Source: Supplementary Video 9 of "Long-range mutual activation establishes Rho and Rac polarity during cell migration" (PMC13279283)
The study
The authors use optogenetics, mechanical perturbations and modelling in human neutrophil-like HL-60 cells, primary T cells and epithelial cells to ask how the front (Rac) and back (Rho) programmes are placed at opposite ends of a cell. Part of the work looks at the membrane lipid PI(4,5)P2 (PIP2).

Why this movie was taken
To compare two PIP2 biosensors in migrating, differentiated HL-60 cells. Left panel: Tubby-R332H-HaloTag, a low-affinity sensor thought to recognise mainly newly generated or exposed PIP2. Right panel: Native-Tubby-miRFP650, a high-affinity sensor that recognises total PIP2. The panels show different cells, each expressing one sensor. Confocal time-lapse; the signal appears green to dark on a pale background, and darker is presumably more sensor. No drug or light activation is mentioned for this movie. The printed clock, in the left panel, runs from 0 to 145 s; the frame interval is not stated. Scale bar 10 µm.

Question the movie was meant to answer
Where in a migrating cell is each PIP2 sensor found, and does its distribution change over time as the cell moves?

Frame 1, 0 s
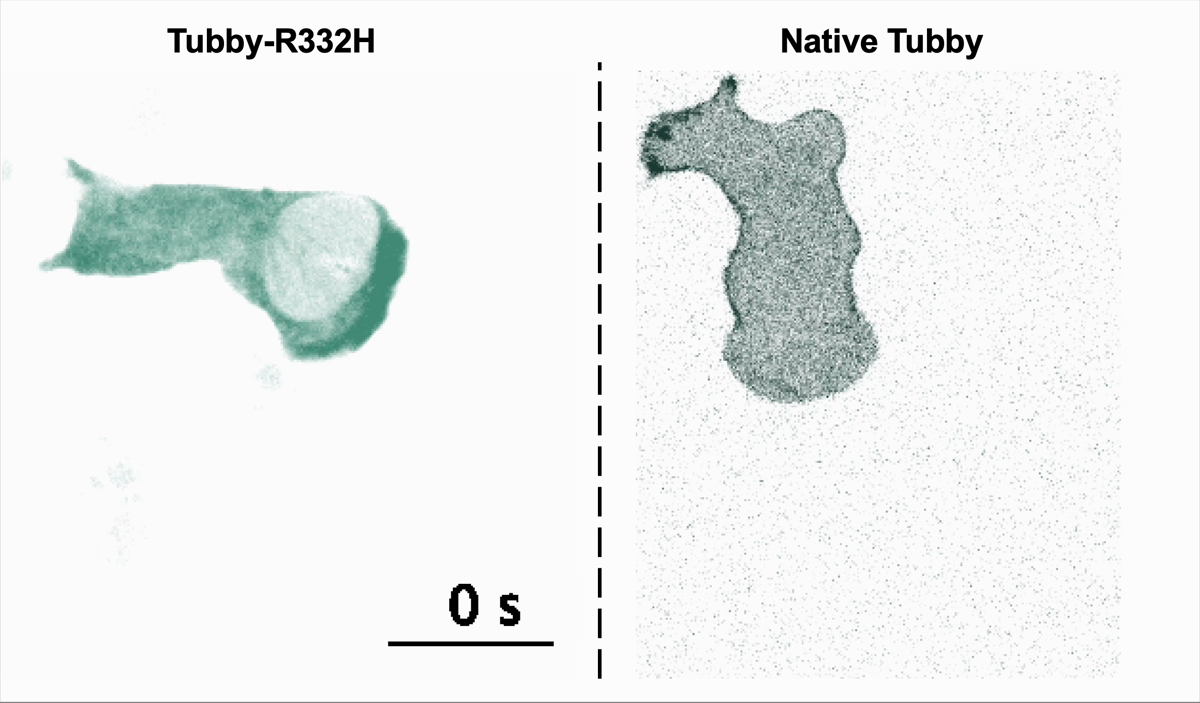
Differentiated HL-60 cells crawl as neutrophils do: Rac drives branched actin assembly to push out the front, while Rho drives myosin contraction to pull in the rear. PIP2, a lipid of the inner plasma membrane leaflet, could connect these programmes. In other work it anchors ERM proteins that tie membrane to cortex, regulates actin-binding proteins, and is consumed by PI3K and phospholipase C. Tubby binds PIP2. The native form should report the total pool, whereas weak-binding R332H is thought to favour newly made or exposed lipid, so comparing them asks whether these pools occupy different places.

Both cells are already elongated and polarised. Native Tubby is concentrated along the flanks and in dense patches at the narrow, spiky end, probably the uropod; the broad opposite end, probably the front, has little distinct rim, suggesting that its membrane holds less total PIP2. R332H instead forms a thick crescent at the rounded end, beyond a pale oval that is probably the nucleus excluding the sensor, while the opposite end tapers into points resembling retraction fibres. If the rounded end leads, R332H marks the front, but only movement can confirm either axis. Thicker cytoplasm or folded membrane could also contribute to the crescent.

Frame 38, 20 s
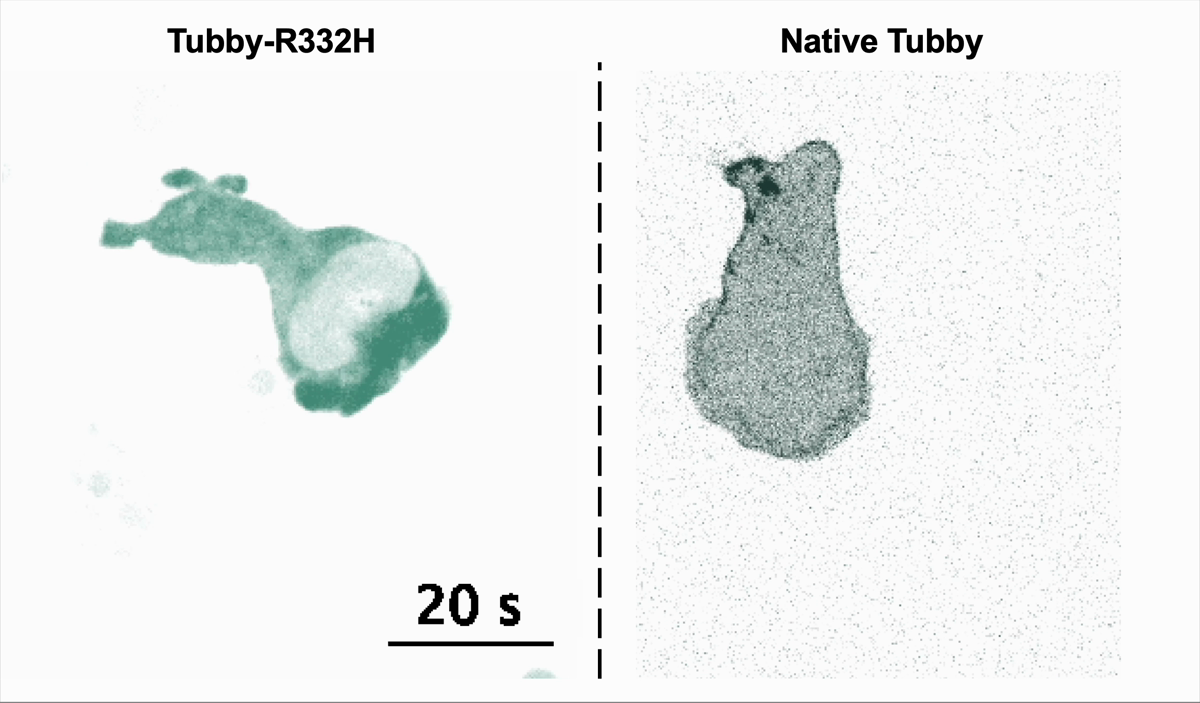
Both cells crawl toward their broad ends, confirming the proposed polarity: each front advances about 3–4 µm in 20 s, a typical fast amoeboid pace, probably driven by Rac-dependent actin assembly. R332H stays concentrated ahead of the nucleus as that edge moves, and its crescent deepens and turns angular, so the enrichment travels with the front. That fits PIP2 being made or exposed there, although this thick zone could also hold more unbound, cytosolic sensor. The nucleus becomes bean-shaped, as expected of a soft, lobed neutrophil-like nucleus.

In the native Tubby cell, the spiky side branch is drawn into the body, probably by Rho-driven myosin contraction, while fine retraction fibres trail from it. Its dense patches persist and compact, so total PIP2 remains high at the rear, though crumpled membrane could exaggerate this. The front broadens with only a faint, patchy rim: low in sensor, but not devoid of it. The R332H cell's tail also shortens, narrowing into small lobes late in the interval, without comparable sensor enrichment.

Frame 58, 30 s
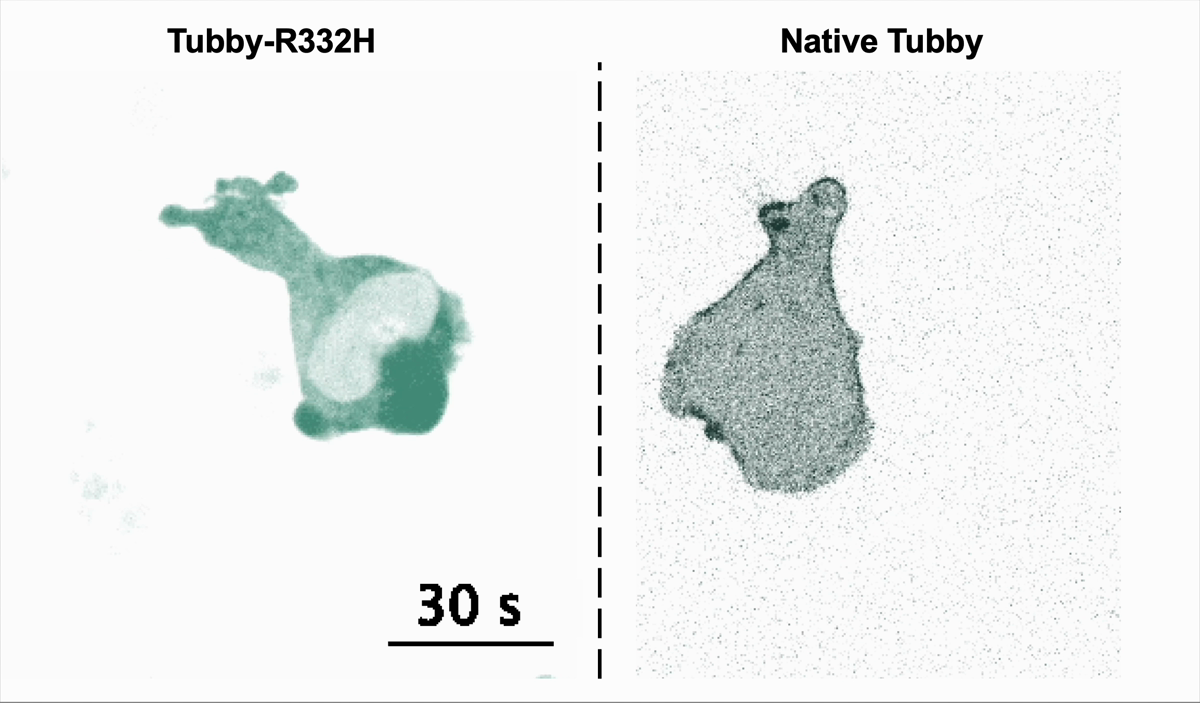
Both cells reshape their fronts while pulling in their rears. In the native Tubby cell, the leading edge advances about 2 µm, but one side becomes notched between two lobes; a small sensor spot at that notch at 25 s grows into a dense patch by 30 s. Total PIP2 thus seems to rise where protrusion has stalled or reversed and stays low on the advancing lobes. Rac activity has probably split locally, with Rho-type contraction between the lobes, although buckled membrane could also concentrate the sensor. The rear narrows, keeping its compact patches and a rimmed knob.

In the R332H cell, the frontal crescent gathers into a dense block pressed against the nucleus, with a smaller dense lobe at the opposite corner of the front, so this enrichment is mobile within the front. A thin, ragged veil extending from one side carries much less sensor, so protrusion alone does not predict signal, and cell thickness remains a plausible contributor. The tail tip moves forward 3–4 µm while the dense front pushes out about 3 µm, so contraction and protrusion nearly keep pace and the cell shortens by less than 1 µm.

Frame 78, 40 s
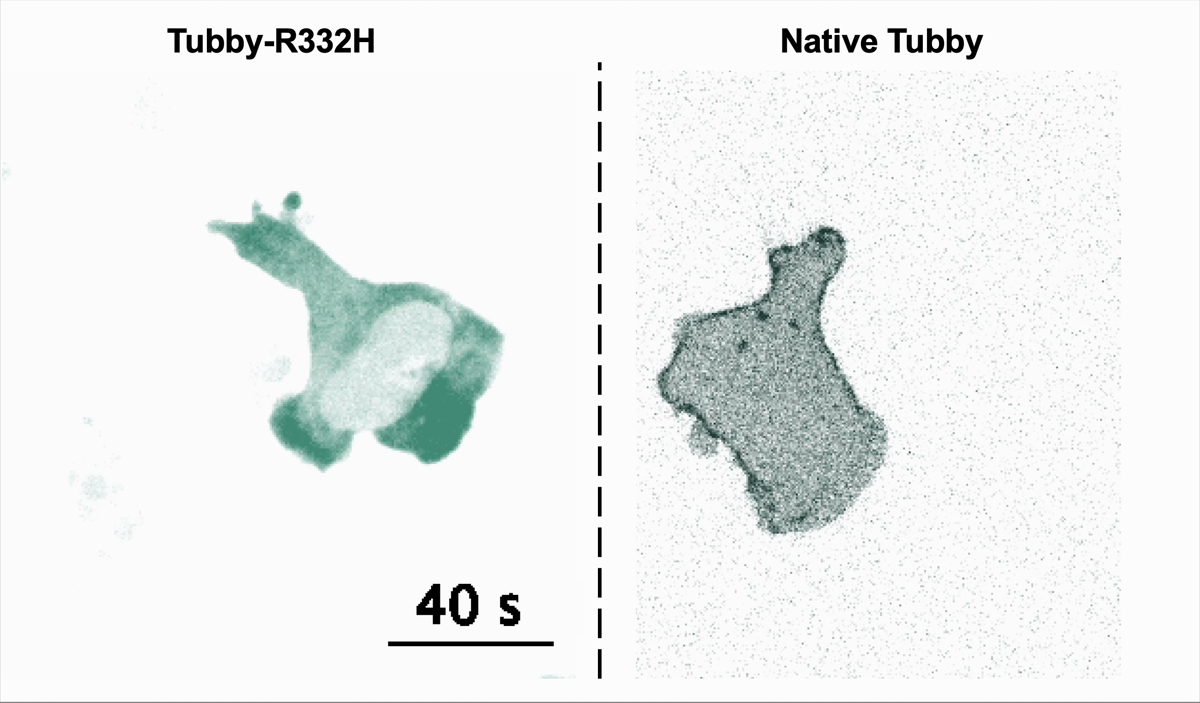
The R332H cell splits its front into two competing protrusions. The small corner lobe grows into a second broad, sensor-rich front beside the main dense lobe, and both advance about 2 µm while the edge between them stalls. The nucleus slides forward into this cleft and probably displaces sensor-bearing cytoplasm sideways, so crowding could explain some of the enrichment. The ragged side veil fills into an angular protrusion with intermediate signal: R332H can rise after an edge extends, whether through PIP2 exposure or simple thickening. The tail tip moves in by roughly 3 µm.

The native Tubby cell instead resolves its split front, turning toward one lobe. That lobe keeps advancing with a faint rim, whereas the other stalls and gains a sharper sensor-rich edge, as if taking on flank character. At the notch, the dense patch gives way to a small, sensor-poor protrusion, strengthening the inverse link between total PIP2 and protrusion. The rear shortens, and new puncta in the body may be endocytic structures or membrane folds.

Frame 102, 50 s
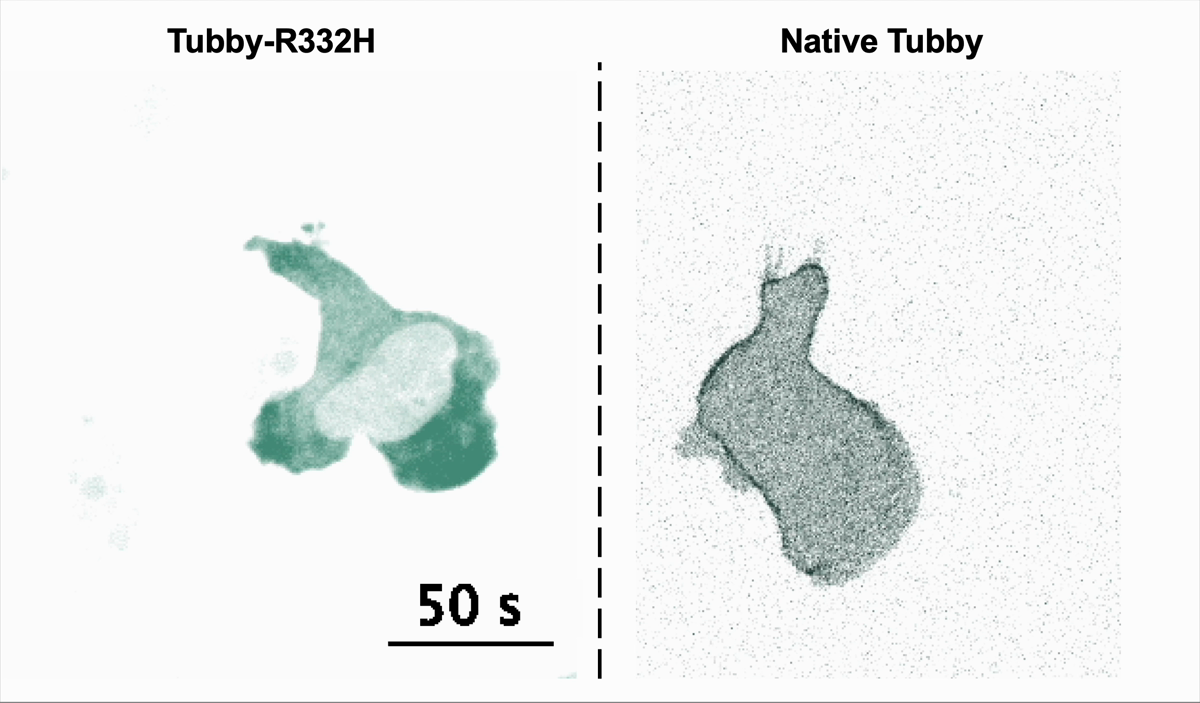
The native Tubby cell commits to one front, settling its earlier competition. The winning lobe advances about 3 µm into a smooth, broad edge with a faint rim, while the losing lobe withdraws about 2.5 µm and rounds into a continuous, sensor-rich flank. Total PIP2 therefore tracks the loss of protrusive identity, probably as Rac activity fades and cortical attachment and contraction take over. Thin, sensor-poor veils spread from both flanks beyond a dense line at their bases, so low sensor accompanies even small side protrusions, although their thinness contributes. The rear's dense patch fades to a thin rim late in the interval as retraction fibres trail behind, and the body puncta vanish early, so rear enrichment is dynamic.

The R332H cell keeps both fronts. The main lobe stays dense and advances nearly 2 µm; its rival spreads sideways but becomes paler and patchier, probably thinning or losing the competition. The nucleus remains wedged at the cleft while the tail retracts over 2 µm.

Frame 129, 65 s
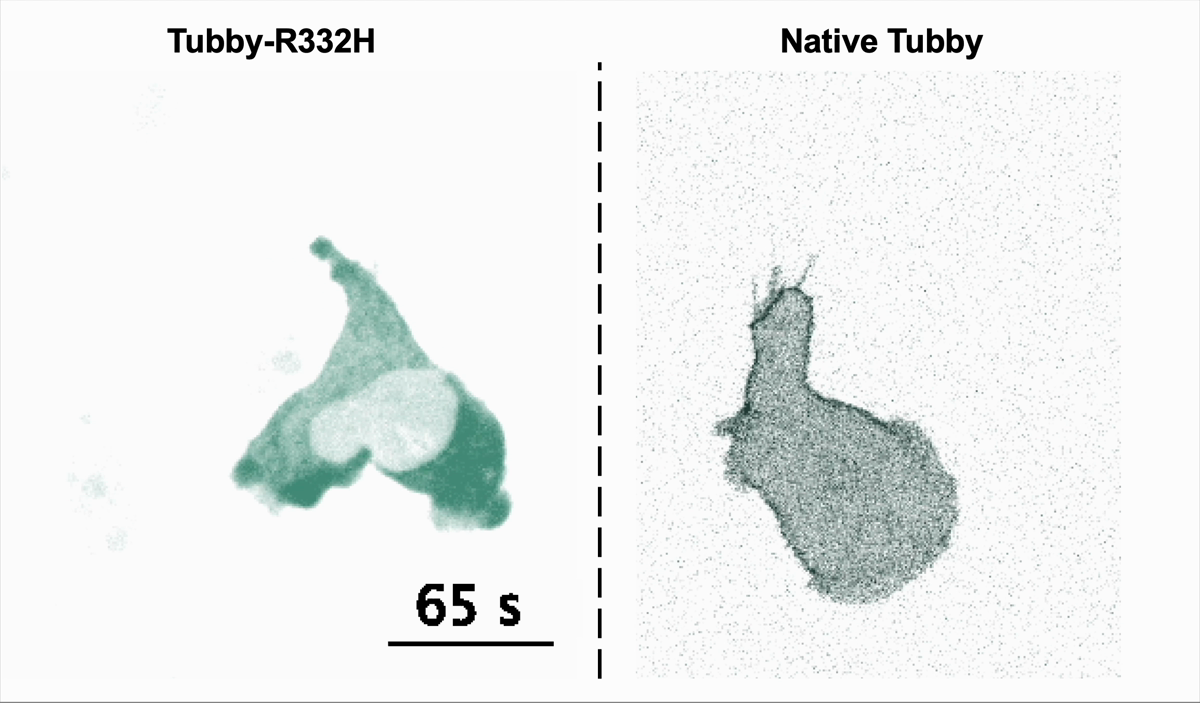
The R332H cell keeps extending two fronts. Both advance about 2 µm, and the paler rival regains a dense band along its leading, cleft-facing side, so it was not losing as I suggested. The nucleus moves forward about 2 µm, swings across the cell and indents at the cleft, probably as the diverging fronts pull around it. By 65 s, thin veils at both fronts carry little sensor while dense cytoplasm lies just behind. R332H therefore marks the front region but lags its newest edge, consistent with either delayed PIP2 exposure or later thickening. The tail swings about 4 µm sideways and straightens into a narrow point.

The native Tubby cell keeps one front, advancing about 2 µm with a faint rim. Its side veils withdraw into a compact, spiky, sensor-rich patch, again linking lost protrusion to high total PIP2, or to crumpled membrane. The neighbouring flank pulls in, probably through myosin contraction, and the rear follows by about 1.5 µm, keeping a distinct rim and trailing retraction fibres. Faint curved marks in the body around 55–60 s largely fade, perhaps transient membrane folds.

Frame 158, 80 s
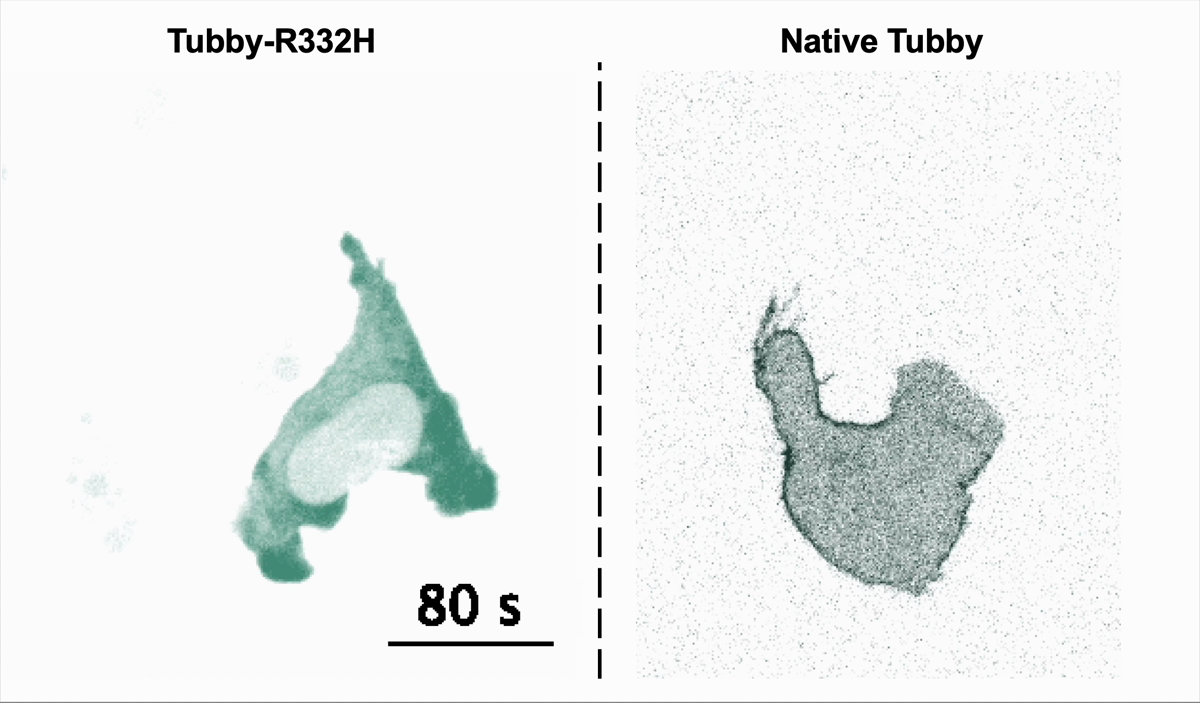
The native Tubby cell repolarises, so the commitment I described at 50 s was temporary. A thin, sensor-poor veil grows from a previously dense flank by 70 s and becomes a broad lobe by 80 s, extending about 4 µm, probably under renewed Rac activity. The former front stalls, and its side nearest the lobe notches and gains a ragged, sensor-rich rim. Total PIP2 therefore swaps with protrusion in both directions: it falls where a front emerges and rises where one fails, though membrane folding could contribute. The opposite flank pulls in, its spiky veil compacting into a dense patch, and the rear follows by about 2 µm.

The R332H cell now favours the smaller front, which extends steadily into a dense-tipped finger, 4–5 µm in all. Its rival stops advancing at about 70 s and has begun to withdraw, by about 1.5 µm at 80 s. The nucleus shifts about 2.5 µm toward the finger, mostly after 70 s, and loses its indentation, so it moves in step with the rival's first retreat and after the finger began growing. The failing front stays dense, with signal spreading along its flank toward the tail, so R332H neither predicts ongoing protrusion nor always lags the newest edge.

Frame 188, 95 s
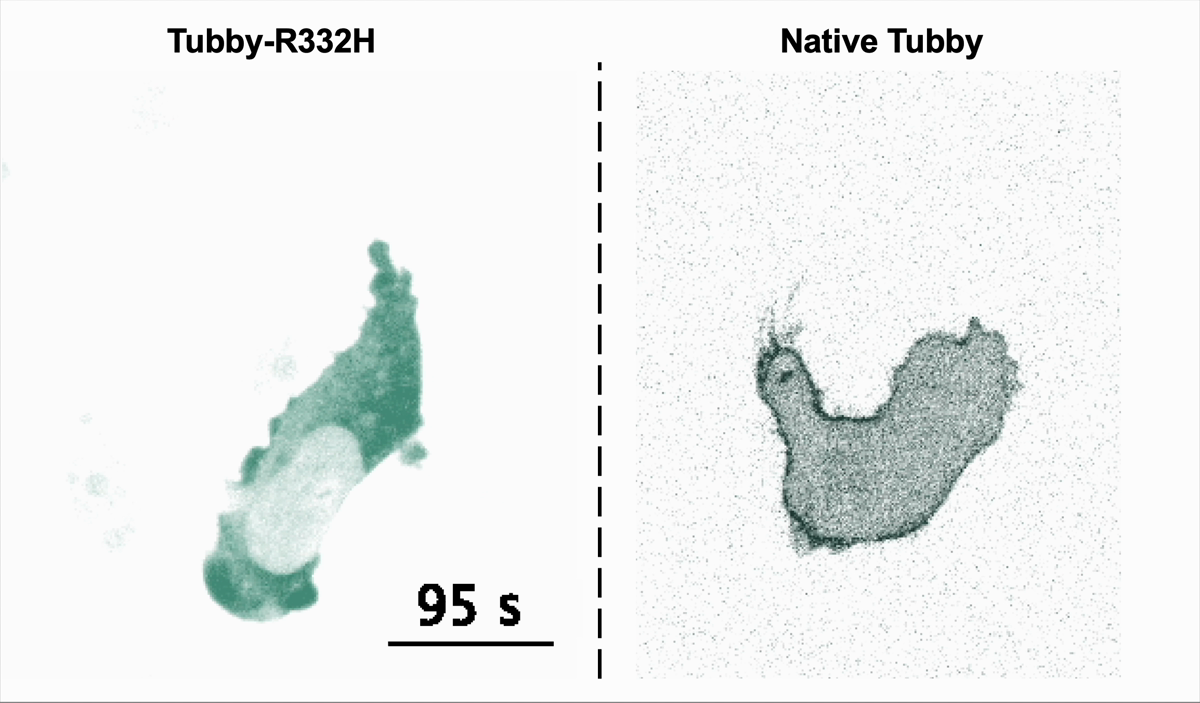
Both cells settle their competition between fronts by dismantling the loser. In the R332H cell, the stalled front necks into a knob by 90 s and retracts about 4–5 µm, leaving a small remnant, probably as Rac activity fades and contraction takes over. The surviving finger broadens into a rounded front that advances about 2 µm, and the nucleus slides about 4 µm toward it, realigning with the new axis. R332H stays dense along parts of this front but also rises behind the nucleus as the losing front is absorbed. Displaced cytoplasm carrying unbound sensor explains that rise more simply than new PIP2 production, so R332H is not confined to the front here.

The native Tubby cell completes a near U-turn. Its new lobe advances about 2 µm with a faint rim, while the old front withdraws nearly 3 µm and becomes a smooth, sensor-rich flank ending in a dense, ragged patch. By 95 s the new edge turns spiky and slightly denser, perhaps slowing.

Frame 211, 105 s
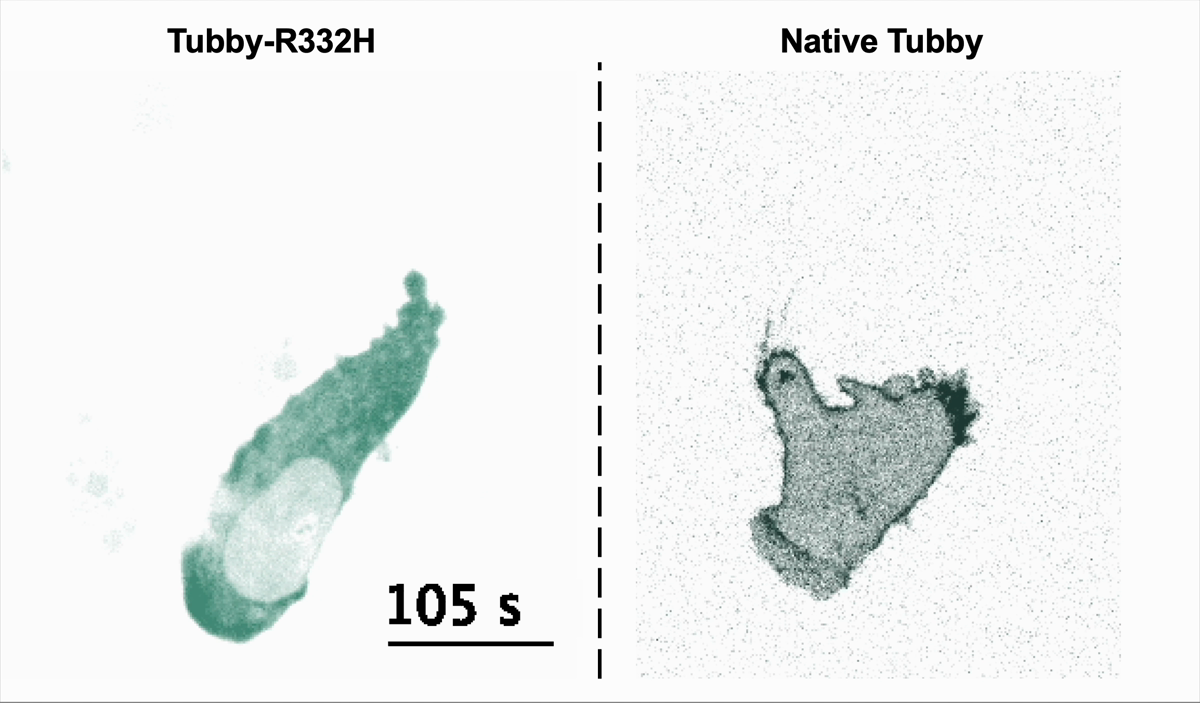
The native Tubby cell reverses again, so the near U-turn I called complete at 95 s was short-lived. Its recent front, already stalled, gains a sharper rim by 100 s while moving back only about 0.5 µm on average, then pulls back about 3 µm in all and collapses into the densest patch so far. The opposite corner, the ragged remnant of the older front, meanwhile extends a thin veil about 2–3 µm beyond a dense line at its base. The early rim suggests that total PIP2 begins rising as Rac-driven protrusion stalls, not only after collapse, although crumpled membrane probably intensifies the final patch: the cell's total in-focus sensor barely changes as the patch forms, so this is redistribution. The rear knob stays nearly in place, keeping its dense spot, while a small tongue grows from the adjoining concave flank.

The R332H cell consolidates one axis. Its front advances nearly 2 µm as a smooth crescent, the nucleus follows by about 2 µm, and the failed front's remnant nearly disappears. Frontal bias hardly recovers: signal behind the nucleus pales by only a few per cent, and the front averages no more than about 1.1 times the rear, against 1.6 times at 65 s. A single, stable front therefore does not need strong R332H enrichment, and the rear signal is most simply cytoplasm displaced from the absorbed front.

